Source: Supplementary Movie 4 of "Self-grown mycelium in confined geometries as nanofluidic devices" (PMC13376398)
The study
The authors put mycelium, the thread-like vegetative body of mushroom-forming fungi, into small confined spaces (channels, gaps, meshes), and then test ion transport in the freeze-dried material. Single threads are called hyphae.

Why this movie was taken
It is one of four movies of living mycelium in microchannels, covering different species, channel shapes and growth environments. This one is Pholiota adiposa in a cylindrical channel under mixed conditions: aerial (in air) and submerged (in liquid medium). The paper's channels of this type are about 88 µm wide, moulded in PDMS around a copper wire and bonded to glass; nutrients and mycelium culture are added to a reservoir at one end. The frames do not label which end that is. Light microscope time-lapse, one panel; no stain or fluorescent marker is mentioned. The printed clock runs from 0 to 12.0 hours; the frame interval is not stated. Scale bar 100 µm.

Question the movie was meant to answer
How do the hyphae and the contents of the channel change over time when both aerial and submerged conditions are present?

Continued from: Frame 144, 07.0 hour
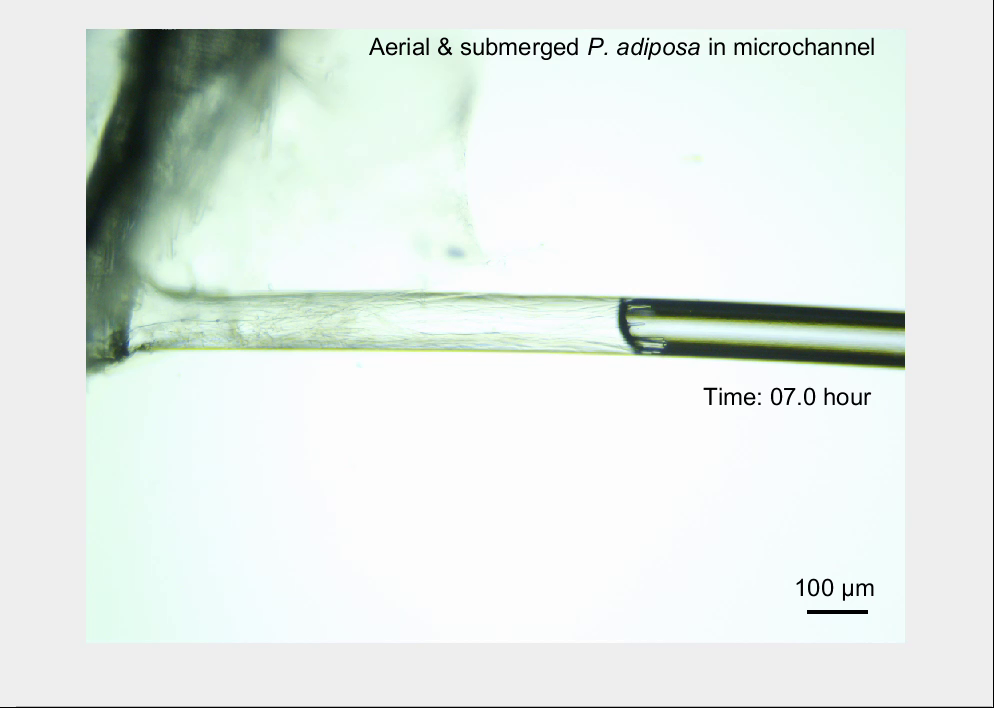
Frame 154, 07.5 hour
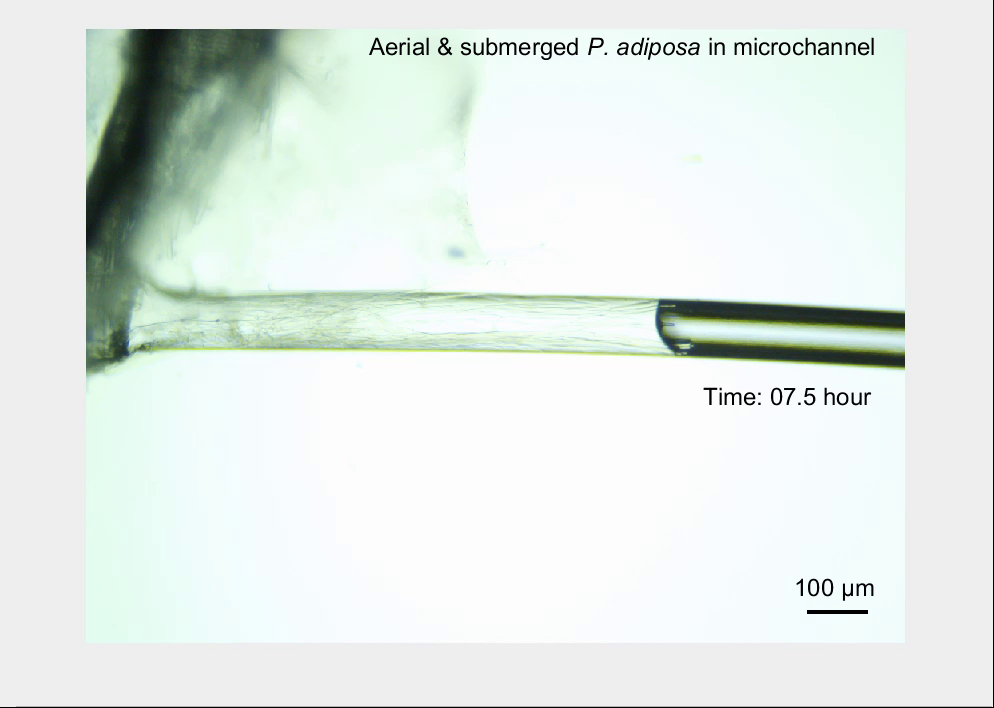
The medium now outruns the aerial hyphae, advancing about 60 µm in this half hour, its fastest pace so far. Their tips move only about 40–50 µm, so the threads beside both walls, and to a lesser extent mid-channel, protrude less into the air. Tips carried by the meniscus should have kept up with it. Instead they have advanced by roughly 30–45 µm in each half hour since 5.5 hours, while the liquid has varied from about 25 to 60 µm. This makes autonomous tip growth at roughly 80 µm per hour the best explanation, although individual hyphae still cannot be followed.

The meniscus has become smoother while keeping its tilt, as expected if it has slipped free of hyphae that were pinning it. Two faster half hours in succession weaken the regular alternation I described earlier, so a rising drive is also possible.

Submerged threads crowd close to the new front along the trailing wall, probably including freshly wetted aerial hyphae.

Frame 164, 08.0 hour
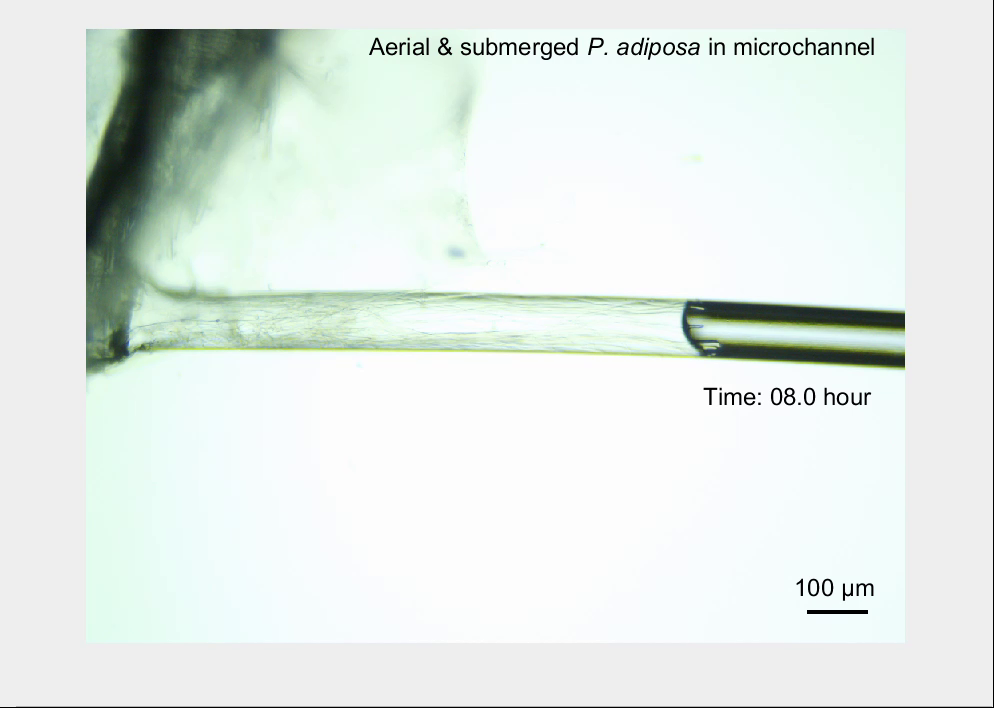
The aerial hyphae and the medium are back in step, because the liquid has slowed while the tips have kept their pace. The meniscus advances about 40–45 µm in this half hour, against roughly 60 µm before, and almost equally at both walls, so its tilt persists. The thread tips beside both walls and mid-channel also move about 40–45 µm. That nearly unchanged tip rate, despite the slower liquid, fits autonomous growth at 80–90 µm per hour, although this interval alone would also fit carriage. The rising drive I considered at 7.5 hours now looks less likely.

The two fronts have stayed within a few tens of micrometres of each other for hours, so they are probably coupled. Hyphae crossing the surface could hold the liquid back when it overtakes them and wick it forward when they lead, but a similar external filling rate could be coincidence. Fine submerged hyphae again reach the new front, especially along the trailing wall, while mid-channel liquid remains sparsely colonised.

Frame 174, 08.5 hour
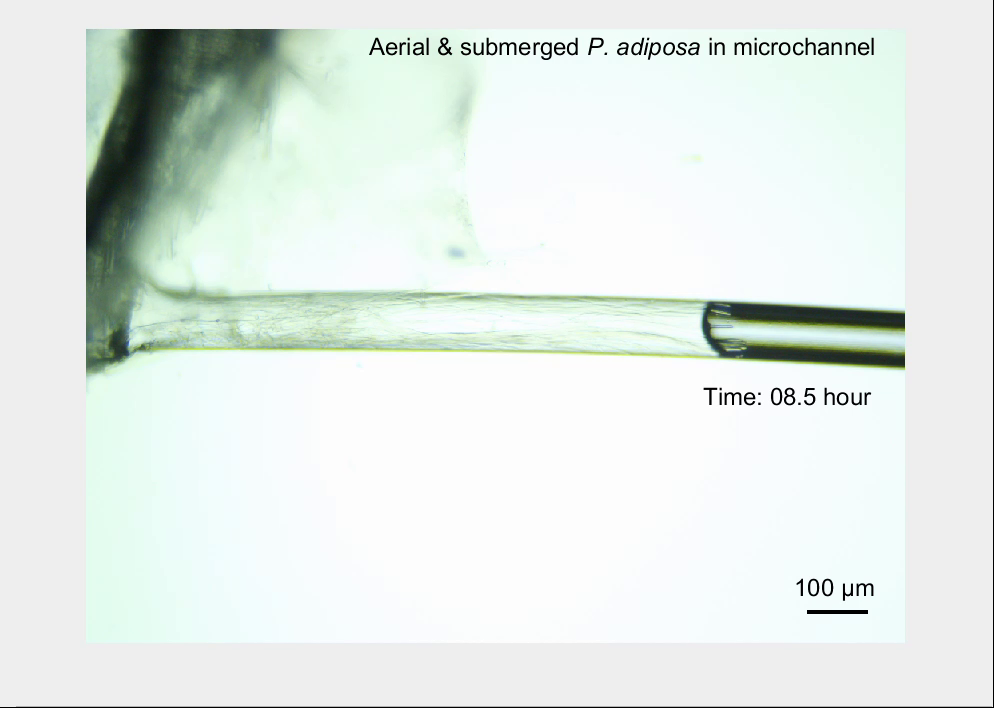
The aerial hyphae are now gaining on the medium. The thread tips beside both walls and mid-channel advance about 45 µm in this half hour, while the meniscus moves roughly 35 µm at the trailing wall and only 25–30 µm at the leading wall. The threads therefore protrude further into the air and stand out as a fuller fan. Together with 7.5 hours, when the liquid outran the tips, this supports a tip growth rate near 90 µm per hour that varies less than the liquid's. It also weakens simple carriage by the meniscus. The tilt eases as the leading edge slows most, and that edge carries a cluster of crossing hyphae, so local pinning probably contributes.

Behind the front, a long curved hypha or bundle now stands out, running from mid-channel toward the leading wall. At the rate above, tip growth could not have produced its whole length in half an hour, so existing hyphae have probably shifted together or into focus.

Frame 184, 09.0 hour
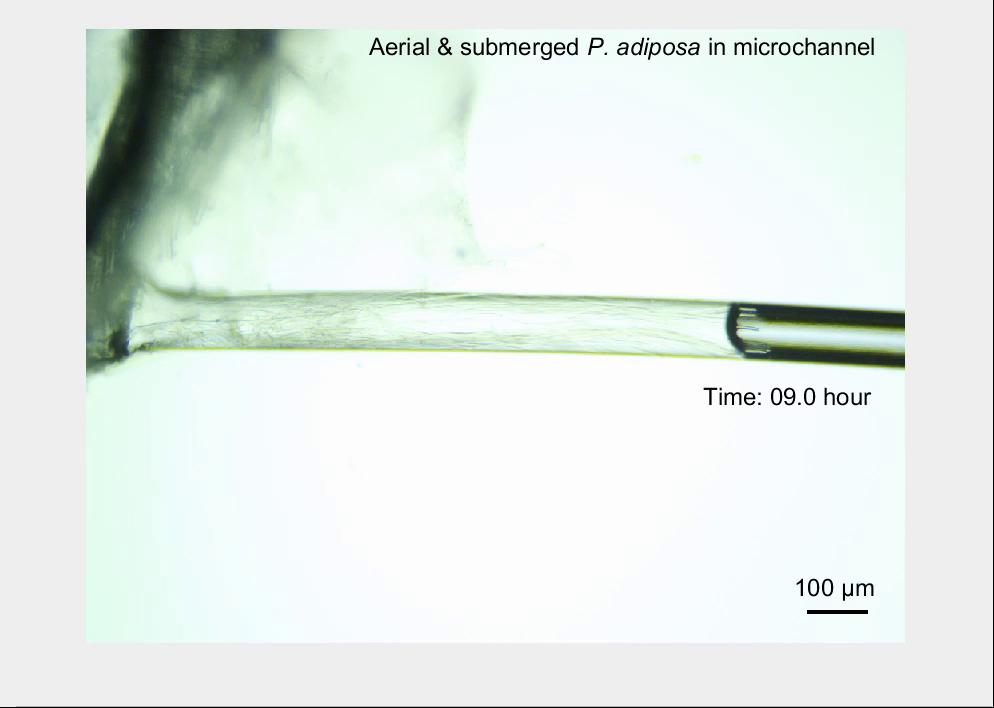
The aerial hyphae and the medium are back in step, mostly because the liquid has sped up. The meniscus advances about 40 µm in this half hour, nearly equally at both walls, while the thread tips beside both walls and mid-channel again move about 40–45 µm. The threads therefore keep the longer reach gained at 8.5 hours. A tip rate that stays near 80–90 µm per hour while the liquid changes pace still favours autonomous growth. The leading edge recovers its pace although hyphae still cross it there, so any pinning by that cluster is intermittent, or the liquid's drive varies.

The threads beside the trailing wall now lie more nearly parallel to the channel, probably turned by the moving surface or replaced by others. The long curved hypha or bundle keeps its course and now reaches nearly to the meniscus at the leading wall. It probably continues into the aerial cluster there, which would give those tips a cytoplasmic route back to medium, but the dark meniscus hides the join.

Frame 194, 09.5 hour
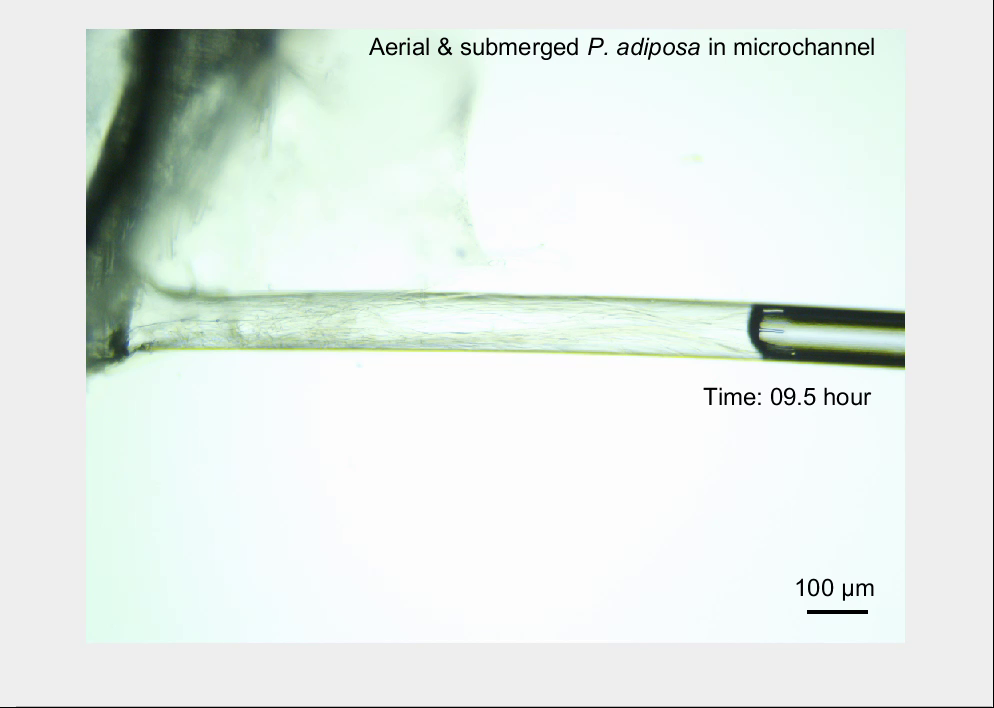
The aerial hyphae gain slightly on the medium again, mainly because the liquid has slowed. The meniscus advances about 35 µm in this half hour at both walls and mid-channel, against roughly 40 µm before. The thread tips mid-channel and beside the trailing wall still move about 40–45 µm. As at 8.5 hours, slower liquid exposes longer threads, which favours autonomous tip growth at 80–90 µm per hour over carriage.

The leading wall looks different: its aerial cluster has become sparse, leaving a small bright point about 40 µm beyond the earlier tips. Some of those threads were probably overtaken by the liquid or moved out of focus, and the point may be a tip or droplet, although its position is where a tip growing at the same rate would lie. The meniscus slows by a similar amount at every height, so a weaker drive explains this step better than pinning at that wall alone.

The mid-channel thread now lies straighter along the channel, while fine submerged hyphae extend into the newly wetted stretch.

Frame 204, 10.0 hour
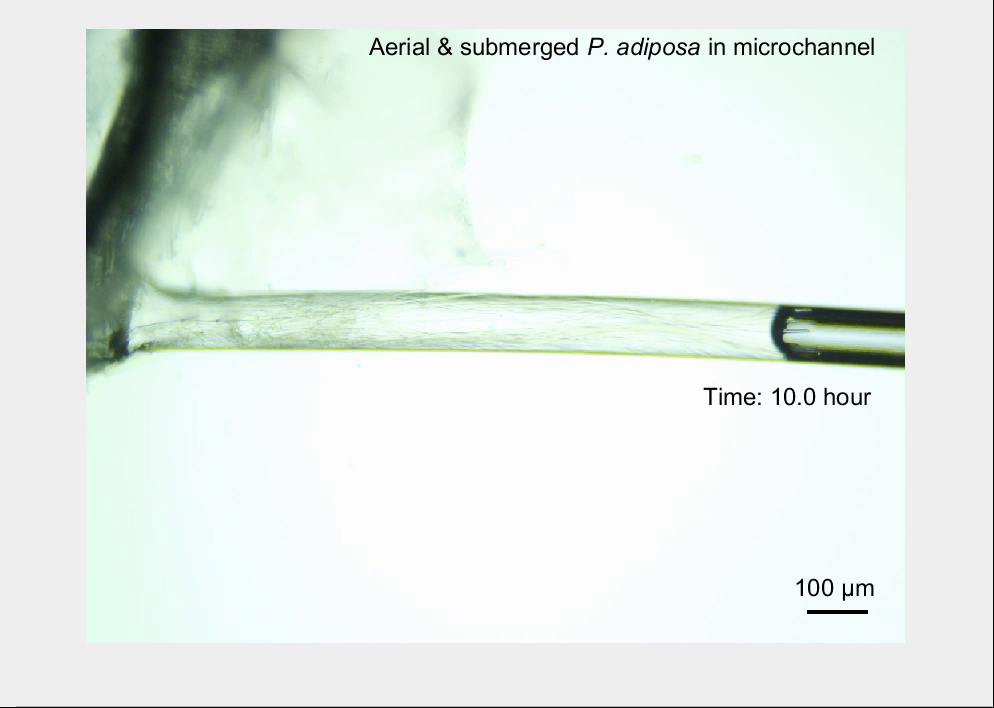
The aerial hyphae and the medium advance nearly in step again. The meniscus moves about 40 µm in this half hour, with similar progress at both walls, so its tilt remains. The thread tips beside the trailing wall and mid-channel move about 40–45 µm and keep their reach into the air. The tip rate again stays near 80–90 µm per hour, but with the liquid this close, the interval alone cannot separate growth from carriage.

At the leading wall, the bright point has moved about 40 µm and now lies among several fine, lengthwise threads. This makes a hyphal tip likelier than a droplet. It also suggests that the sparse cluster at 9.5 hours was partly hidden or out of focus rather than mostly engulfed, though new branches may contribute.

Submerged oblique hyphae reach into the newly wetted stretch, probably including overtaken aerial threads that can now absorb medium directly.

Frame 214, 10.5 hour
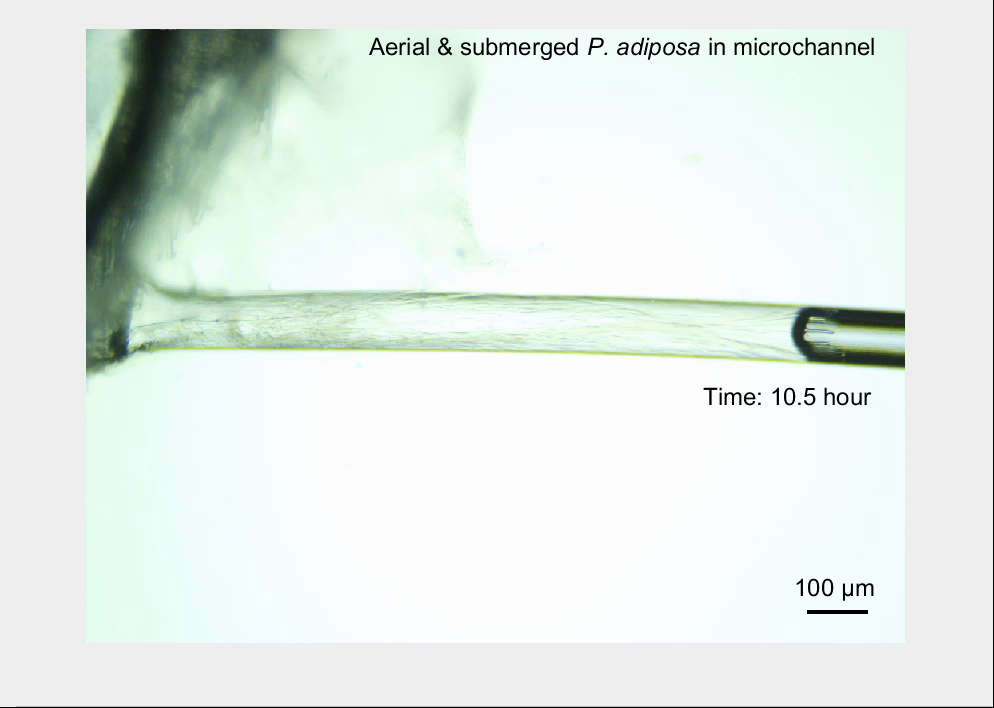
The aerial hyphae regain a slight lead because the medium slows while the mid-channel tip keeps its pace. The meniscus advances about 35 µm in this half hour, against roughly 40 µm before, whereas the slender mid-channel thread moves about 40 µm and reaches slightly farther into the air. Its rate, near 80 µm per hour, stays within the earlier range. The difference from the liquid is only a few micrometres, so this step adds modest support for autonomous tip growth and does not exclude carriage.

At the leading wall, several lengthwise threads now stand out more clearly, further supporting hyphal tips over a droplet. New branches or a shift into focus could both add to their number.

Behind the front, oblique submerged hyphae form a clearer strand running from mid-channel toward the leading wall, and finer threads converge on the meniscus at the trailing wall. They probably connect to the aerial threads and supply them with medium and cytoplasm, but the dark meniscus hides the joins.

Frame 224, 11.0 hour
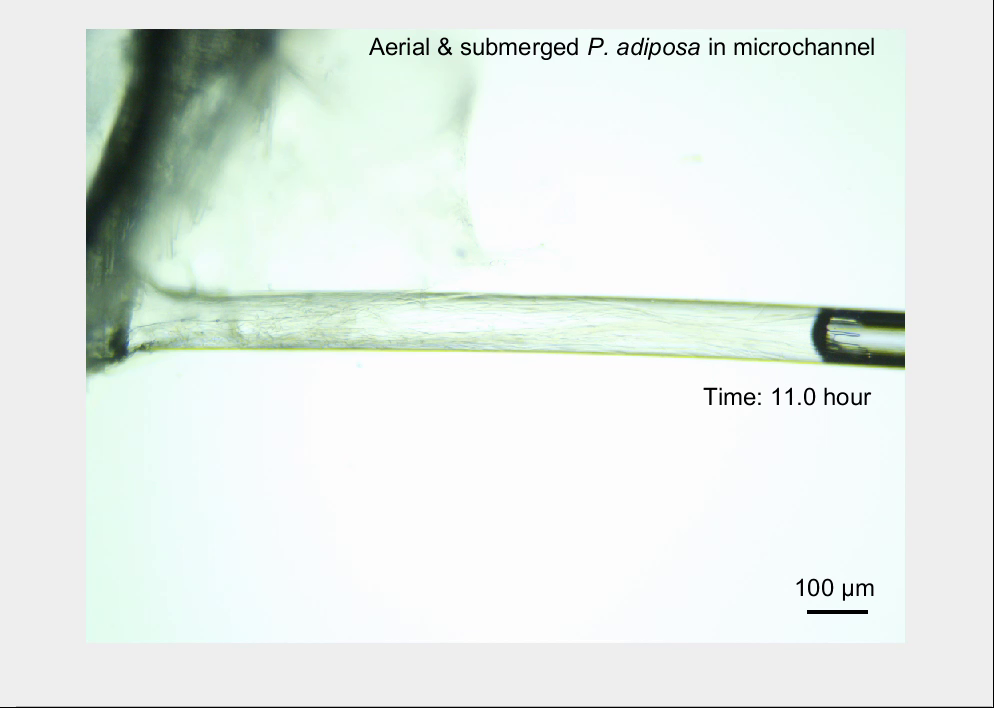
The aerial hyphae stretch their lead over the medium further. The meniscus advances only about 30–33 µm in this half hour, slightly less than before and least at the leading wall, while the farthest mid-channel thread moves about 40–45 µm. Two successive gains, this one about 10 µm, make carriage by the liquid a poorer explanation and keep the apparent tip rate at 80–90 µm per hour.

The main mid-channel thread remains nearly straight. A short curved line now stands beside it close to the meniscus, and could be a second hypha, a side branch or a film of liquid caught between neighbouring threads. Threads beside the trailing wall stand out more clearly, but their farthest faint tips move about as far as the others, so better visibility rather than faster growth probably explains the change.

In the liquid, a fine oblique hypha now stands out near the trailing wall. The strand toward the leading wall has become less distinct, more likely through a shift in position or focus than loss of hyphae. Mid-channel liquid near the front stays sparsely colonised.

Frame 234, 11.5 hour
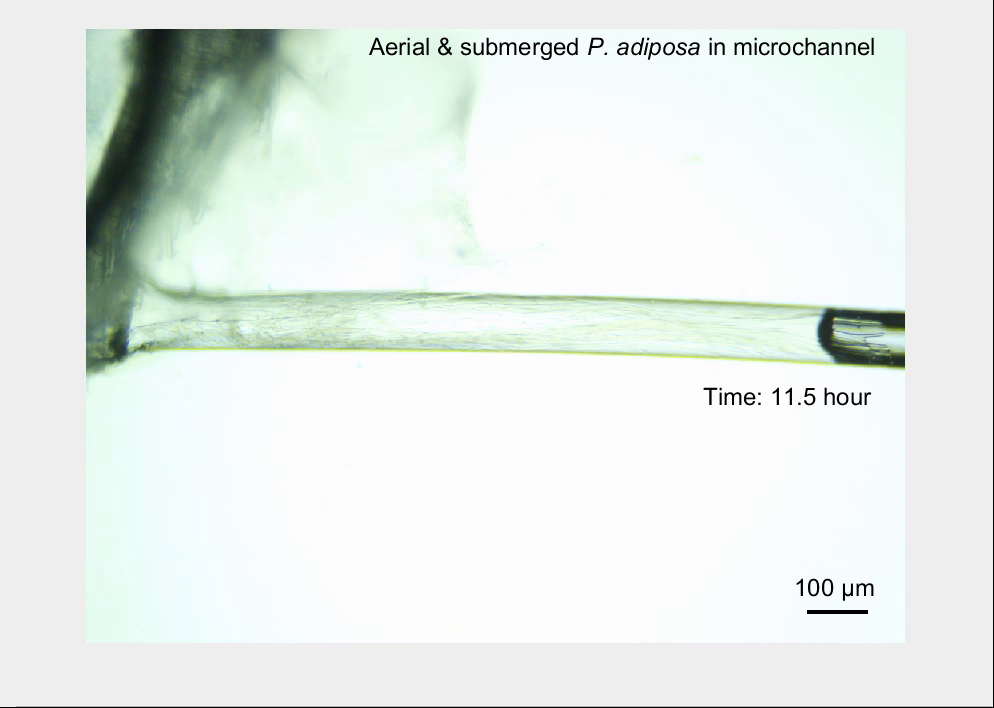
The aerial hyphae now clearly leave the medium behind. The meniscus advances only about 8–10 µm over most of its width and up to about 18 µm at the leading wall in this half hour, against roughly 30–33 µm before. Thread tips mid-channel and beside the trailing wall move about 40 µm, leaving them roughly 30 µm more exposed. This is the strongest evidence so far for autonomous tip growth near 80 µm per hour, because a nearly stalled meniscus could not have carried them that far.

The aerial tips probably draw water and cytoplasm from their submerged parts, so they need not wait for the liquid. A mid-channel thread now looks forked, which could be a side branch, two crossing hyphae, or medium held as a film between two neighbouring hyphae.

The liquid may be slowed by pinning on the hyphae crossing its surface, or by a weaker filling drive. It stalls least at the leading wall, where many threads cross, so pinning by that cluster alone explains the slowdown poorly. My 8.0-hour suggestion that leading hyphae wick the medium forward as a body also looks weaker, since their growing lead came with slower liquid. Oblique submerged hyphae near the trailing wall still run up to the meniscus.

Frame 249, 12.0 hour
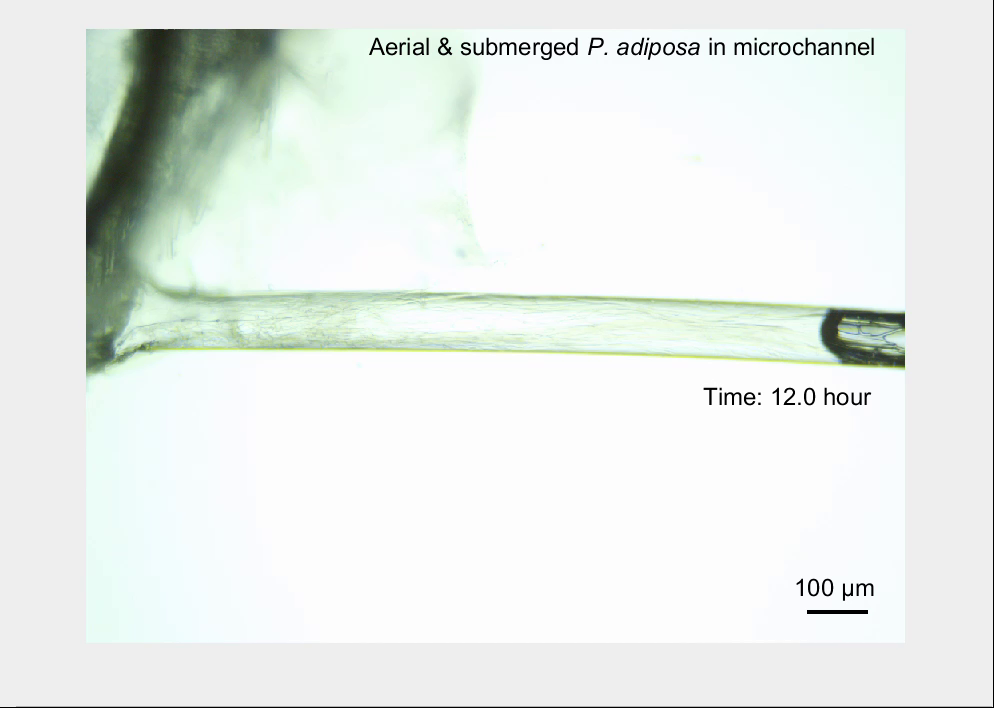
The aerial hyphae keep extending while the medium almost stalls for a second half hour. The meniscus advances only about 5–8 µm, against about 10 µm before, whereas threads in the air now run to the edge of the view, at least 30 µm beyond their earlier tips. Because the tips have probably left the view, this is a minimum. It further supports autonomous tip growth, fed from the submerged mycelium behind.

The aerial threads now look forked and crossed, like a small open mesh rather than a fan. The fork seen at 11.5 hours is no longer in its old place, and a similar one lies about 25–30 µm farther on. A hyphal branch point should stay put once formed, so that fork is more likely two hyphae crossing or medium held as a film between them. By contrast, a small dark stub that keeps its position beside the trailing-wall threads has become a short cross-link to the next thread, as a side branch would, though a bridge of liquid could look the same. More hyphae crossing the surface could pin the meniscus, but a weaker filling drive remains possible.

At the channel mouth, a dark patch clears and reveals fibrous mycelium, perhaps as a small air pocket rewets. The medium had already slowed, so this cannot have started the stall. The submerged mesh stays in place.

